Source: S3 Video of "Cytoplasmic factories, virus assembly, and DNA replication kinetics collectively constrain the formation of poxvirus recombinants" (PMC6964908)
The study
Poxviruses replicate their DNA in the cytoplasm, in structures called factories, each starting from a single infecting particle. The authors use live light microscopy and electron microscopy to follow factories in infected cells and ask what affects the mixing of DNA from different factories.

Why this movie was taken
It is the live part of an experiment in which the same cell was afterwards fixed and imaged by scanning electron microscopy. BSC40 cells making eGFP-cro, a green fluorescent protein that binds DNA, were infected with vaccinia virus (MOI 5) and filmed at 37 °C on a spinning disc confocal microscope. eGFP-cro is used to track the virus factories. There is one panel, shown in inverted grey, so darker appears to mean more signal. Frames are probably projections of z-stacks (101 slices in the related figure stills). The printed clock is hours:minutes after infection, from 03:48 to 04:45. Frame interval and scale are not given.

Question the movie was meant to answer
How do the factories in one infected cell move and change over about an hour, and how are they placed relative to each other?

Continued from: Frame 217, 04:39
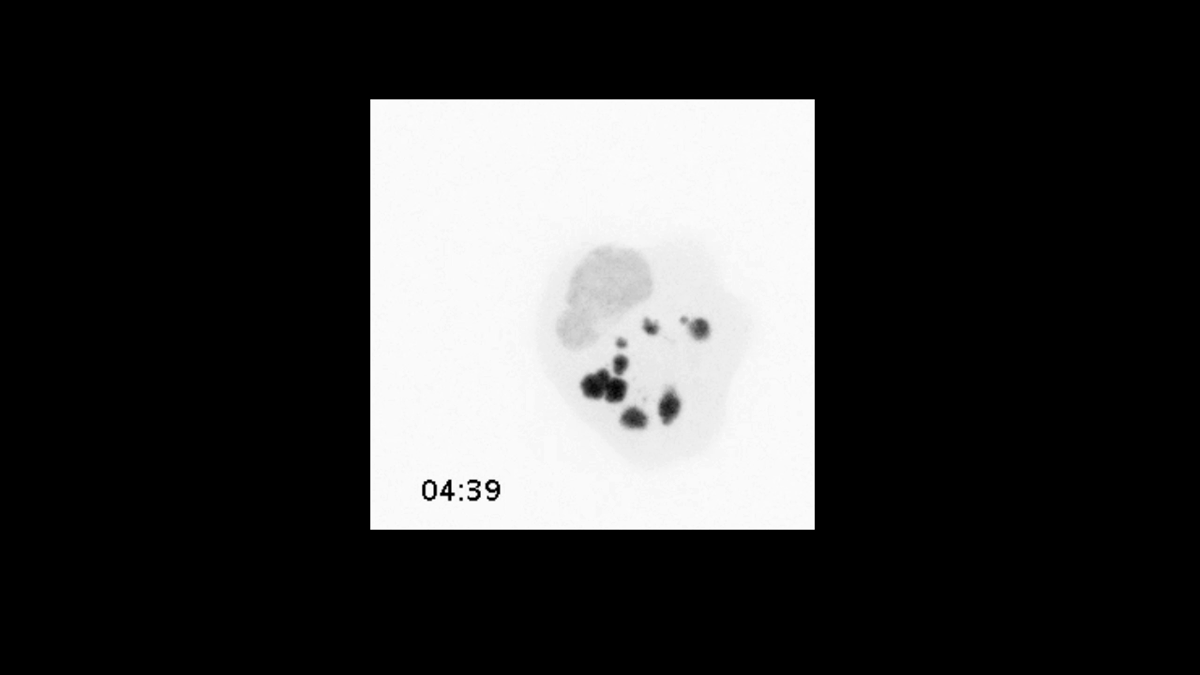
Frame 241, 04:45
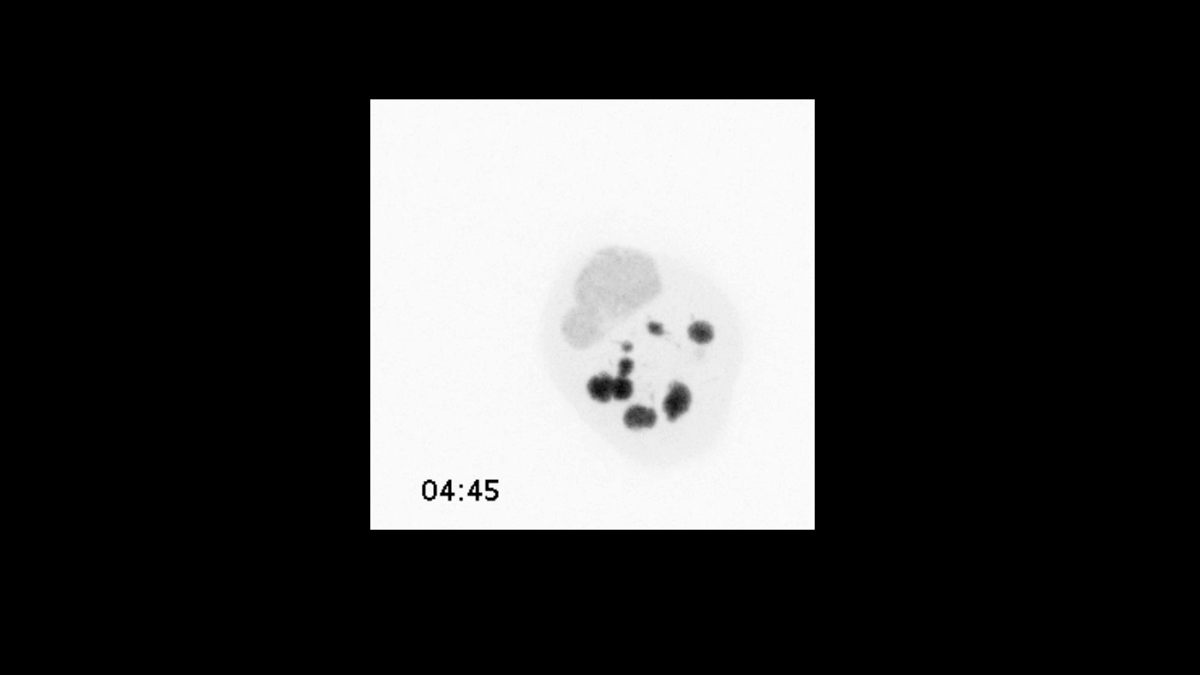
The infected cell draws in its process and rounds its margin, while its factories end the hour in much the same arrangement and with no merger demonstrated. The small mass beside the edge factory is gone by 04:42 and the factory again looks like one rounded body, so the separation at 04:39 was brief. The mass probably rejoined its neighbour or moved out of the sampled depth, and blending remains unproven.

The outer, bilobed and edge factories all enlarge together at 04:42, reversing their shared shrinkage, so this is a return into the sampled depth rather than growth or swelling. By 04:45 the outer large factory still carries a small lobe on its peripheral end, where the small mass docked, so that mass has probably not blended in. The formerly bilobed factory widens and regains a shallow waist. Beside the nucleus, the pair's small lobe is obscured but the main cleft persists, and the tapered factory still meets one partner only through a narrow neck.

The thread from the small factory persists through 04:45, and another runs from the small body near the nuclear pinch, possibly DNA strands drawn out by cytoplasmic forces. The nucleus stays pinched. Repeated contact without clear coalescence fits a barrier to mixing, which the electron microscopy could test.

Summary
Vaccinia copies its DNA in cytoplasmic factories, each known from other work to start from one infecting particle (PMC4985154). In this BSC40 cell, sampled every three minutes, eGFP-cro marks seven or eight dense factories at 03:48, ranged around the cytoplasm on one side of the weakly labelled nucleus. They keep that arrangement to 04:45 while the cell moves or the stage drifts by about one nuclear length.

Factories turn, shift and touch within minutes. A small factory reaches its larger neighbour near the cell edge between 04:03 and 04:09, and the two then look like one rounded body. A mass seen briefly beside it at 04:39 is too slight to be the whole newcomer. The bilobed factory repeatedly looks single and then double again (04:03, 04:06, 04:15, 04:21, 04:33). The pair beside the nucleus touches throughout but keeps a cleft, and from 04:21 a third, tapered factory meets it, later by a narrow neck. The bilobed, outer and edge factories also shrink and recover together (03:51, 04:36 to 04:42) while the pair does not, so many apparent size changes probably reflect sampled depth.

The cell extends and withdraws broad processes, around 04:15 and from 04:33 to 04:39, and its nucleus becomes pinched. Blebbing and contraction are known in vaccinia-infected cells (PMC5425256). This remodelling may stir the factories. ER membrane or stiff, packed DNA may limit their blending, but neither is tested here.

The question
The movie answers partly. It shows clearly that factories stay as neighbours around the nucleus, make small relative movements and change shape (compare 03:48 with 04:45). It also shows that neighbours come into apparent contact: the edge pair is apart at 03:48 and joined by 04:09, and the cluster beside the nucleus has three members from 04:21. Apparent contact does not quickly produce one rounded body beside the nucleus, where the cleft persists at 04:18, 04:33 and 04:45. Whether DNA mixes remains unanswered. The edge pair is the best candidate for fusion: its joined outline at 04:15 is about as large as both partners together. But projection can hide overlap, saturation prevents a check that the summed fluorescence is conserved, and one label cannot distinguish two genomes. The electron microscopy could show whether boundaries remain.

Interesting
1. The nucleus goes from a bean shape (03:48) to two unequal lobes (04:33, 04:45). Cytoskeletal force or a softened lamina could cause this; division is unlikely. I am confident of the shape change, not of its cause. Lamin and actin labels, with actomyosin inhibitors and uninfected controls, would test it.

2. A faint thread runs from the small factory beside the nucleus's larger lobe toward the edge factory from 04:39 to 04:45, and another leaves a nearby small body at 04:45. They could be DNA drawn out by motors or flow, and might carry DNA between factories. I am moderately sure they exist, but unsure what they are. High-resolution imaging with a second DNA label and a microtubule marker, with and without nocodazole, would help.

3. The factories show no obvious growth over the hour, and the eGFP-cro signal weakens by 04:45, by about 40% in the nucleus and about a third in the small factory beside it. The diffuse cytoplasmic signal fades too, as do factories in other cells filmed in this study, so bleaching is the simplest explanation; slower replication or limited probe could also contribute. I am fairly sure of the fading, less sure about growth because early interiors are saturated and depth varies. EdU pulses, unsaturated volume measurements and a bleaching control would separate these.

